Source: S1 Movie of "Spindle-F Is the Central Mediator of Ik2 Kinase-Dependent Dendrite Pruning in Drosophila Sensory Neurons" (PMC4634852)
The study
During metamorphosis, some Drosophila sensory neurons, including the dorsal class IV dendritic arborization neuron ddaC, lose their larval dendrites but keep their axon. Earlier work showed that the kinase Ik2 is needed for this pruning. The authors test whether the coiled-coil protein Spindle-F (Spn-F), which binds Ik2, has a part in it.

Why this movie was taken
It is part of the basic description of where Spn-F is in the neuron at the start of metamorphosis. The same ddaC neuron is followed live in an intact animal by laser scanning confocal microscopy. Spn-F-GFP (shown in grey; brighter means more tagged protein) is expressed only in class IV neurons with ppk-GAL4; no mutation or drug is mentioned. Single panel. The printed clock gives hours:minutes after puparium formation (APF), from 0:00 to 2:00. The exact frame interval is not stated, many frames are repeats, and there is no scale bar.

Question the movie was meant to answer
How is Spn-F-GFP distributed in the neuron over the first two hours after puparium formation, and does this change?

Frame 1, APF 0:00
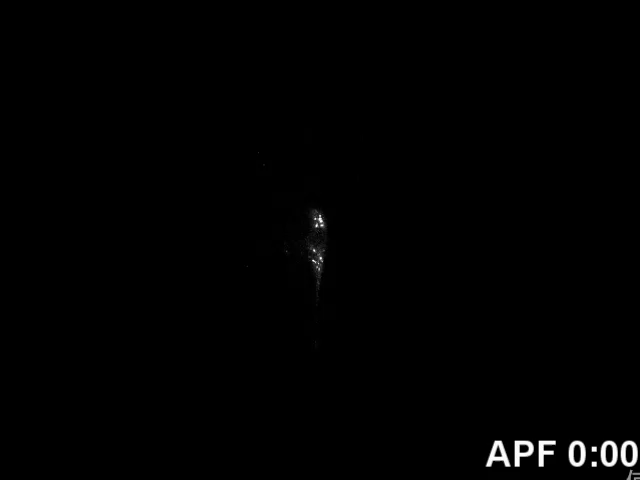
The ddaC neuron is at the start of metamorphosis, and its Spn-F is mostly gathered into discrete clusters in the cell body. In the larva this sensory neuron spreads a large dendritic arbor under the epidermis and sends one axon to the central nervous system. From other work, the ecdysone pulse around pupariation starts a pruning programme through its receptor and the factors Sox14 and Mical. Proximal dendrites are severed several hours later, after local microtubule breakdown, while the axon is spared. Ik2 kinase is required, and Spn-F, a coiled-coil protein that binds Ik2, could act as an adaptor that places or relays the kinase's activity. In other fly cells Spn-F associates with microtubules and the dynein light chain, so its position may depend on transport.

At 0:00, Spn-F-GFP forms bright puncta in two groups on either side of a dim zone, probably the nucleus, with weak diffuse signal around them. Only faint signal enters the tapering process leaving the soma, which cannot be identified as dendrite or axon from this marker alone. The rest of the arbor is not visible, which reports little detectable Spn-F there, not missing dendrites. The movie asks whether these clusters persist, disperse or move over two hours.

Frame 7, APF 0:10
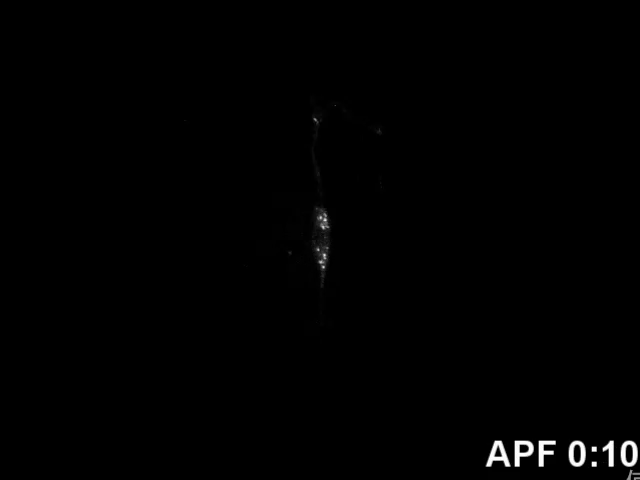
The neuron keeps its Spn-F in clusters in the cell body through the first ten minutes of pupariation. Both groups of puncta remain on either side of the dim, probably nuclear, zone. Individual puncta are arranged somewhat differently within each group, so the clusters may be mobile or exchanging material, but at this spacing they cannot be matched one to one. They stay confined to the cytoplasm at the two ends of the soma, perhaps held by a microtubule- or dynein-linked anchor.

A second process, leaving the opposite pole of the soma, now carries faint Spn-F-GFP, with a bright spot at its outer end. From there a fainter stretch arches away and runs obliquely to another spot, so this process probably branches and is a dendrite. Some Spn-F is therefore present outside the soma. It need not be newly exported: the puncta look softer and the first process is fainter far from the soma, so a change in focal plane probably brought this neurite into view. Total somatic Spn-F-GFP is unchanged, and there is no clear dispersal so far.

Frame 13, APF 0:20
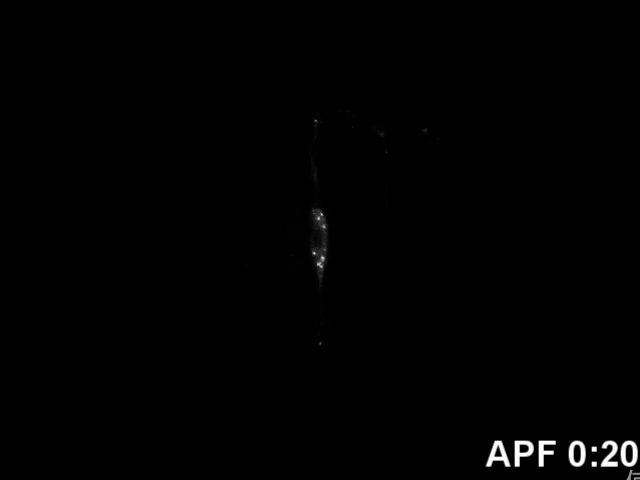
The neuron still holds most of its Spn-F in somatic puncta at twenty minutes, and the protein remains excluded from the central zone. That zone is now a darker oval bordered by a thin rim of diffuse Spn-F-GFP, which strengthens its reading as the nucleus surrounded by cytoplasm.

Fewer bright puncta are visible, most clearly in the group nearer the second process. Clusters could have merged or lost protein, but some have probably just left the optical section, because the sharper nuclear outline suggests a slightly different plane through the soma. Diffuse signal does not rise clearly to match, so this is not good evidence for dispersal.

Small Spn-F spots also appear far along the first process and in faint, branch-like stretches beyond the second. A minor pool therefore lies in the neurites, but ten-minute sampling cannot separate transport from a focus change, and no spot can be followed out of the soma.

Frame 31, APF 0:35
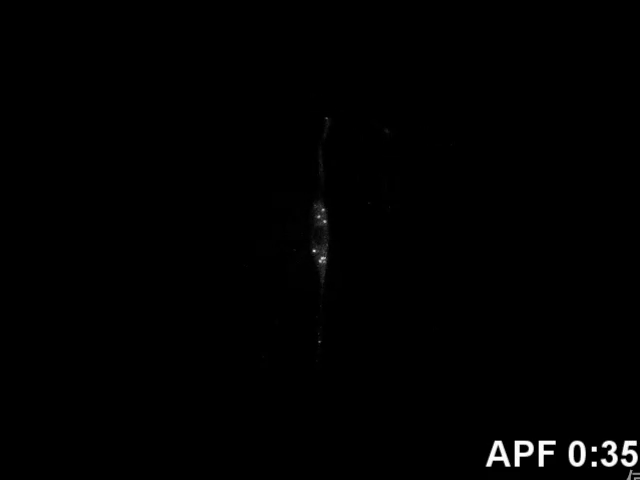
The neuron keeps its Spn-F in long-lived clusters in the soma through thirty-five minutes. At five-minute sampling the pattern is recognisable: about three puncta on the second-process side of the nucleus, and a lone punctum plus a close-set group on the other side. This weakens the earlier suggestion of substantial rearrangement, since much of it may have been focus. The close-set group becomes more compact, which could mean clusters drawing together, perhaps along microtubules, but a small tilt of the cell would look similar and no fusion is resolved.

The bright spot far along the first process stays at nearly the same distance from the soma, so it behaves like a parked deposit rather than cargo in steady transit. Spn-F signal beyond the second process fades and partly returns, most likely a focus effect rather than loss from the branches. The somatic haze looks slightly grainier at the end, too slight a change to show that clusters are dissolving.

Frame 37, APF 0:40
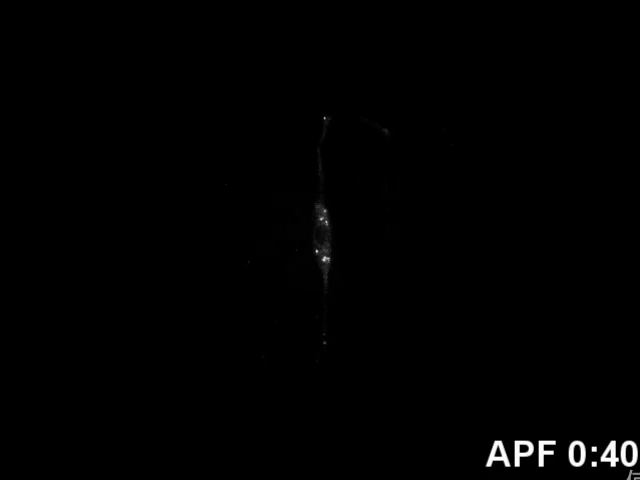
The neuron keeps its Spn-F in the same somatic clusters at forty minutes, with no net shift toward the neurites. The lone punctum and the three-punctum group persist on their respective sides of the nucleus, and the nucleus still excludes Spn-F-GFP. The close-set group now reads as one or two brighter, joined bodies, continuing the compaction seen at 0:35. Spn-F clusters there may be coming together, perhaps through self-association of the coiled-coil protein or by being carried along microtubules toward a common site. Overlap in a slightly tilted or blurred cell could give the same picture, so fusion remains a guess.

The soma and first process have shifted sideways together, probably through movement of the animal, yet the distal Spn-F spot stays at about the same distance from the soma. That again fits a parked deposit. Spn-F-GFP in the branch beyond the second process is slightly clearer, within its earlier focus-related fluctuation.

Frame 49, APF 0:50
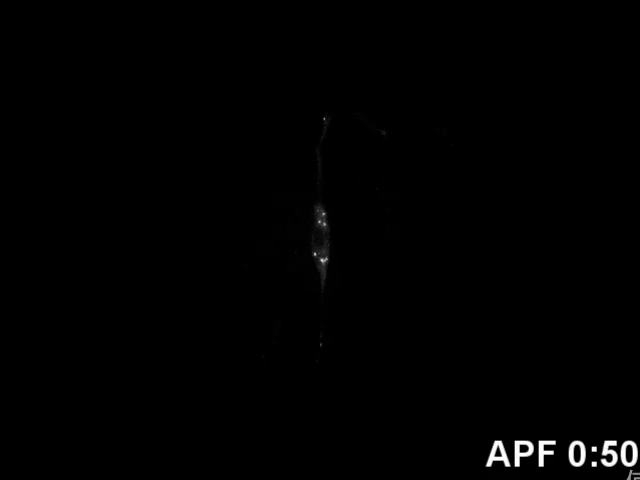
The neuron still holds its Spn-F in recognisable somatic clusters at fifty minutes, with no sign of export into the neurites, but the clusters are slowly losing signal. The three puncta on the second-process side of the nucleus stay in a triangle, and the lone punctum persists across the nucleus from them. Since 0:20, clustered Spn-F-GFP has fallen by about a quarter while the diffuse signal has dropped only about 5%. Some clusters may therefore be losing Spn-F, because even bleaching would dim both pools alike.

The close-set group does not compact further. At 0:45 it is one bright body with a faint neighbour, but by 0:50 it spreads into a short, bent row of touching puncta. The group's summed signal has also fallen by about a quarter since 0:20 while the lone punctum has hardly changed, so simple merging, which would conserve the protein, does not account for its fewer bodies. The clusters are probably separate but close, perhaps jostling on a shared microtubule or membrane anchor and seen at a changing tilt, which could also hide part of their signal.

The distal spot in the first process shifts only with the soma, as expected of a parked deposit.

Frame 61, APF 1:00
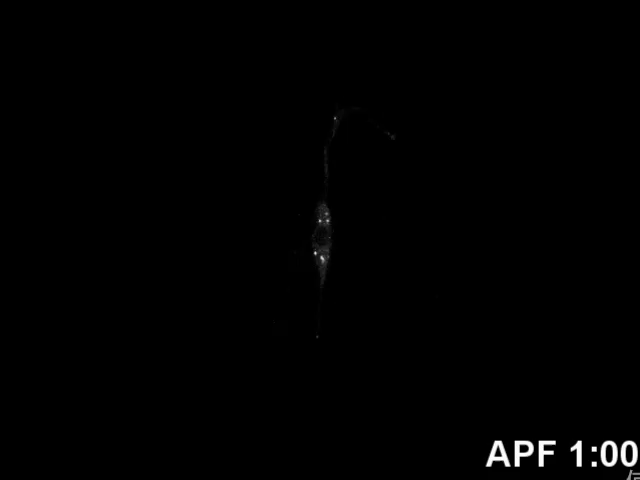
The neuron still keeps its brightest Spn-F in large somatic clusters at one hour, but the close-set group holds less than before. Its summed signal drops by about a third between 0:55 and 1:00, while the lone punctum beside it becomes brighter, so general dimming does not explain the loss. Spn-F may be leaving some clusters and not others, perhaps as Ik2 signalling or an anchor changes. However, the nucleus and second process are also sharper, so part of the group may have left the focal plane. One of the three puncta on the second-process side is dimmer, while its two neighbours persist. Fine specks are visible in the cytoplasm, but no more of them than earlier, so nothing shows clusters breaking into small particles.

At 0:55 small spots line the base of the first process and two lie farther out; by 1:00 only one distal spot is visible. It sits at the distance from the soma that the inner of the two has kept since 0:30. The outer spot has therefore faded or left focus while its inner neighbour brightened, and both behave like parked deposits.

The second process can again be followed through its arch into the oblique branch, which supports reading it as a dendrite of this neuron.

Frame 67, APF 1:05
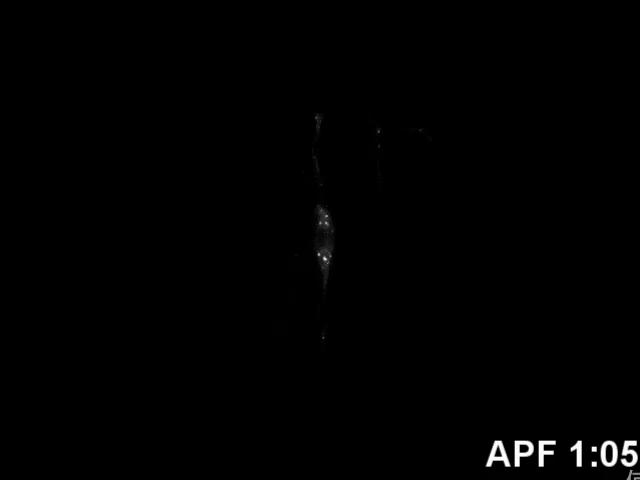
The neuron still concentrates its Spn-F in the same large somatic clusters at 1:05, and the changes since 1:00 are mixed. The punctum that had dimmed on the second-process side is distinct again, restoring the triangle, so it had probably left focus rather than dissolved. Across the nucleus, the lone punctum is dimmer, while the close-set group is compact beside a small neighbour. The group does not regain the signal it lost at 1:00, so that loss may be real. The diffuse signal stays level and the nuclear edge blurs, so there is no visible rise in cytoplasmic Spn-F to match it.

The distal spot in the first process stays at the same distance from the soma as at 1:00.

Spn-F also appears in a neurite stretch running alongside the second process, with two spots on it, and in a short stretch farther out. The upper spot lies near where the oblique branch ended, so this stretch probably belongs to the same dendrite, beyond a branch point. Faint signal was present along this line at 0:10 and 0:20, so the branch has come back into view by tilt or focus and is not evidence of new export.

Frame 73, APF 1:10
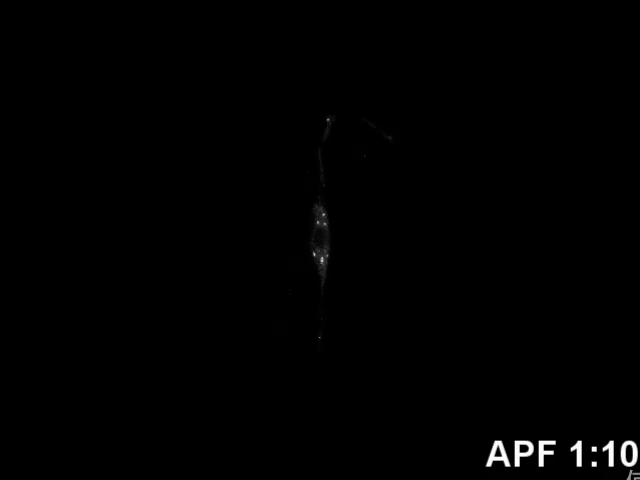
The neuron keeps its Spn-F in recognisable somatic clusters at 1:10, with no export in view, but they hold clearly less than early in the movie. The triangle on the second-process side of the nucleus persists, and the lone punctum opposite is brighter again, so its dimming at 1:05 was probably focus rather than protein loss. The close-set group is elongated once more, with its small neighbour still beside it, as expected of adjacent clusters seen at varying tilt. Beneath this flicker, clustered Spn-F-GFP has fallen by about 40% since 0:20 while the diffuse signal has dropped only about 5%. Uniform bleaching does not give that difference. Clusters could be releasing Spn-F into a cytoplasm that bleaching keeps from brightening, or some may have drifted out of the optical section. The nucleus again stands out as a dark oval that excludes Spn-F.

The distal spot in the first process holds its distance from the soma for a third time point, so this Spn-F particle looks stationary over these ten minutes.

The soma and the far end of the second process shift in opposite directions, so the surrounding tissue has probably tilted or deformed. The stretch seen at 1:05 is gone and the oblique branch visible up to 1:00 has returned, which supports parts of one dendrite passing through focus rather than Spn-F redistributing along it.

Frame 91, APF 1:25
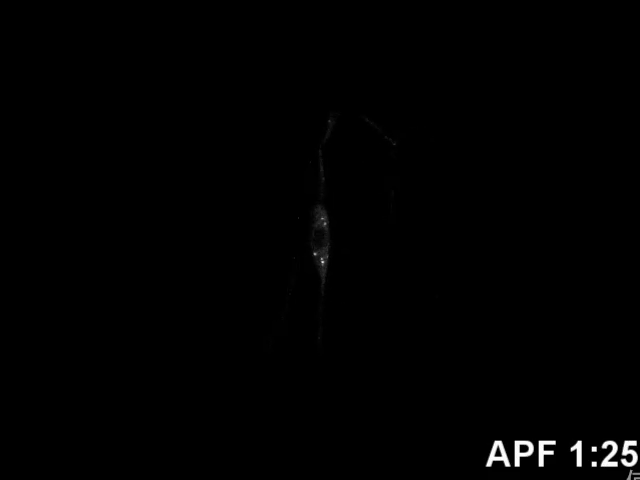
The neuron still keeps its brightest Spn-F in somatic clusters at 1:25, but fewer large ones are visible. The triangle on the second-process side of the nucleus is intact at 1:15. One member is weaker at 1:20, and by 1:25 only two small, close puncta are distinct there, with about half the clustered signal of 1:10. The lone punctum keeps its brightness across the nucleus, and the close-set group now resolves into small neighbouring puncta, again favouring separate clusters over fusion. The diffuse signal falls by only about an eighth, so the loss is local to certain clusters. They could be releasing Spn-F, but the nuclear rim is sharper and faint neurites appear on both sides of the soma, so a tilted plane that leaves one pole out of focus is an alternative. The triangle has recovered from a weaker dimming before.

In the first process, the distal Spn-F spot dims at 1:15 while a faint spot shows farther out, and by 1:25 little of either remains. Both keep nearly fixed distances from the soma, so two faint deposits passing through focus would explain this better than transport.

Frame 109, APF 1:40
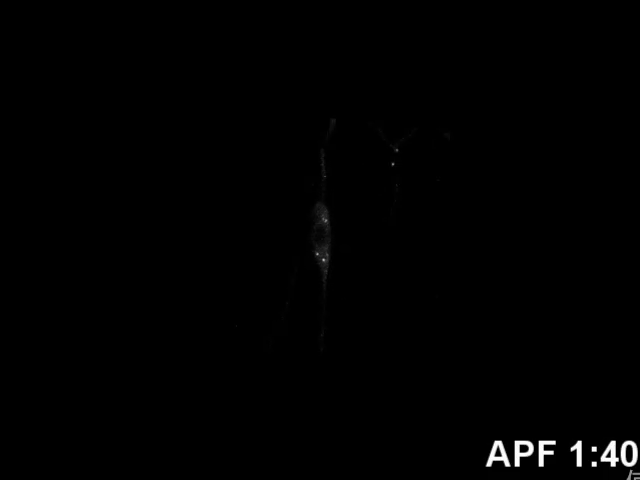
The neuron still keeps its brightest somatic Spn-F in clusters at 1:40, but those on the second-process side of the nucleus stay at less than half their signal of 1:15. They fade to small specks at 1:30 and 1:35, then two touching puncta are clearer again, so the triangle is not restored. Across the nucleus, the lone punctum persists but is dimmer, and the close-set group has shrunk to mainly one bright body, with over a third less signal than at 1:25. The diffuse signal falls by only about a tenth. Spn-F has probably left some of these clusters, although a slowly shifting plane could remove them from view in the same way.

In the dendrite beyond the second process, the oblique branch is now seen to meet a second arm and a stem at a fork, with a Spn-F spot at the junction. This spot brightens at 1:30 and dims at 1:35. At 1:40 a second spot is clear on the stem. Two spots with almost the same spacing were visible there at 1:05, so this is probably the same deposit back in focus rather than new transport. A fainter spot in the second process stays at about the same distance from the soma, giving no evidence of export.

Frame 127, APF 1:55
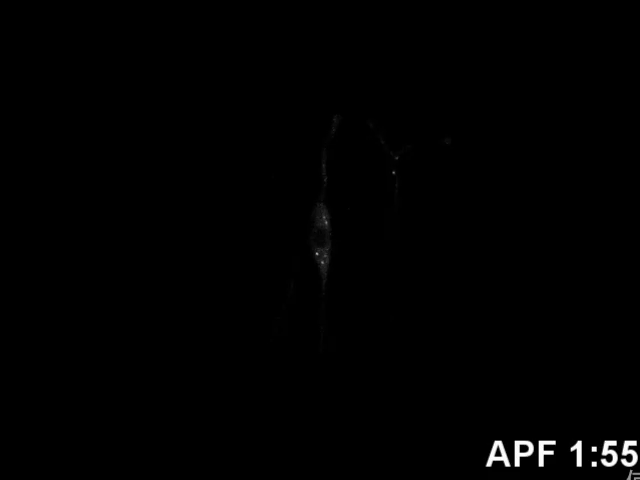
The neuron still has its brightest somatic Spn-F in clusters at 1:55, but these now hold only about a tenth of the somatic signal, and none of the weakened groups has recovered. On the second-process side of the nucleus, two close puncta persist through 1:50 and are weaker at 1:55. Across the nucleus, the lone punctum persists at a steady level throughout, while the close-set group is distinct until 1:50 and then appears as small, dimmer neighbouring puncta. It loses over a third of its signal between 1:40 and 1:55, when the diffuse signal falls only slightly. One dim time point could be focus, but the group has declined across most of the last hour, so a real loss of Spn-F from it is now the more likely reading. No net export into the neurites is seen.

In the forked dendrite, the spot at the fork and its neighbour keep almost constant spacing from 1:40 to 1:55 while the whole fork shifts relative to the soma. Both therefore behave like stationary deposits in moving tissue. Their spacing was nearly the same at 1:05, so the neighbour had most likely been there all along and simply came back into focus.

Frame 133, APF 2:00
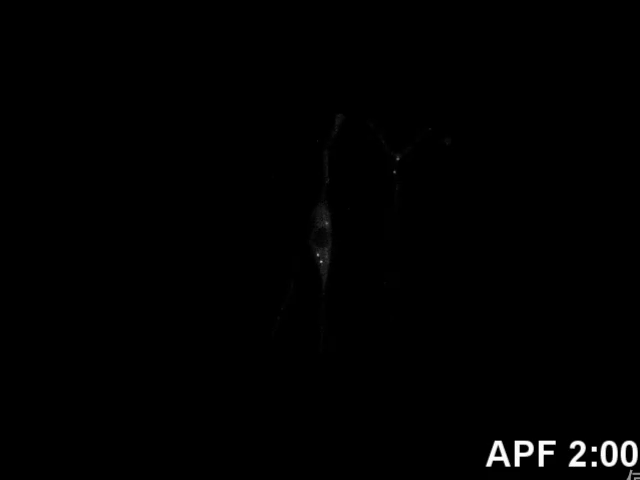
The neuron ends the two hours with only three clear Spn-F clusters in the soma, outside the nucleus, in a smoother and dimmer cytoplasmic haze. The close-set group is again one distinct punctum beside the persistent lone punctum, so its softer look at 1:55 was partly focus or tilt. Its summed signal does not recover, however. On the second-process side, only one distinct punctum remains of the early three. Since 0:00 the clustered signal has fallen by more than 80% and the diffuse signal by about a third, while the lone punctum has dimmed by about as much as the haze. Some clusters have therefore been lost while another survived with only general dimming. Release of Spn-F from those clusters is likely, but the sharper nuclear outline means a shifted plane could contribute.

In the forked dendrite, the spot at the fork and its neighbour keep nearly the same spacing, as expected of stationary deposits. The second arm is clearer and carries a small distal spot, which may only have come into focus.

Over this window, then, Spn-F moves from mainly punctate toward relatively diffuse in the soma, with a minor neurite pool and no visible export. From other work, severing starts around 4 h APF (PMC6438692), so further redistribution after 2:00 remains possible, and this movie does not report Ik2 activity.

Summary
The ddaC neuron enters metamorphosis with Spn-F, an Ik2 partner, packed into cytoplasmic clusters on both sides of a signal-free nucleus. From other work, ecdysone signalling and Ik2 lead to severing of proximal dendrites from about 4 h APF (PMC6438692). At 0:00 the soma holds about eleven bright puncta in weaker diffuse signal. By 0:35 about seven remain, by 1:00 five or six, and at 2:00 three clear ones in a smooth haze that outlines the soma.

Beneath reversible flicker, the neuron trends from punctate toward relatively diffuse Spn-F. Clusters hold about 30% of the somatic signal at first and about 10% at the end. The haze does not brighten; it dims by about a third, and total somatic signal falls by nearly half. Clusters are probably losing protein to the cytoplasm while bleaching lowers everything, but loss of protein from the cell or from the optical section is not excluded. The neurites keep a minor, stationary pool, and no dendrite is seen being severed.

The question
The movie answers partly. Spn-F-GFP starts mainly in somatic puncta (0:00), which become fewer and weaker (0:35, 1:00, 1:25) until relatively more of the signal is diffuse (2:00). The nucleus excludes it throughout. Uniform bleaching alone does not fit: between 0:20 and 1:10 clustered signal falls by about 40% and the haze by about 5%. By 2:00 the lone punctum has dimmed about as much as the haze, while its neighbours have lost more than 80% of their 0:20 signal. Blur alone does not fit either, because the remaining puncta stay sharp. A slowly shifting plane does remain possible, since the nuclear outline sharpens and a dendritic fork comes into view. Dispersal is therefore likely but incomplete and not proven. A second neuron in the same study, filmed from 0:30 to 1:35, keeps its cluster share until about 1:20 and then loses it as its whole image dims, so it is weak support. Without z-information or a larval control, release, its cause and export cannot be settled.

In oocytes, Ik2 phosphorylates Spn-F without causing its degradation (PMC2567969), so Ik2 could alter Spn-F clustering rather than destroy it, but nothing here reports Ik2.

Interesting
First, Spn-F spots at and beside a dendritic fork keep a nearly constant spacing, at 1:05 and again from 1:40 to 2:00, and spots in the first process hold fixed distances from the soma. In S2 cells, Spn-F particles move on microtubules but are immobile when they also contain the microtubule-binding partner Jvl (PMC4510591). Jvl could park Spn-F at such sites, or they could mark local microtubule ends or Golgi outposts. I am fairly sure they are stationary, but unsure of their identity. Imaging Jvl, microtubule-end and Golgi markers with Spn-F, plus photobleaching, would test this.

Second, clusters persist unequally: the lone punctum survives while the close-set group beside it and the triangle across the nucleus fade. Clusters might differ in anchoring or Ik2 access. Confidence is moderate that the loss is selective and low about the cause, because tilt could contribute. Fast z-stacks tracking every cluster, with and without Ik2, Jvl or dynein function, would tell.

Third, the close-set group alternates between one body and several puncta, as at 0:35, 1:00 and 1:25, while its summed signal declines. Clusters may touch without fusing, or exchange material as they lose protein. Confidence is low to moderate, given possible overlap. Super-resolution imaging and photoconverting one cluster would separate contact from mixing, and show whether its protein enters the haze.

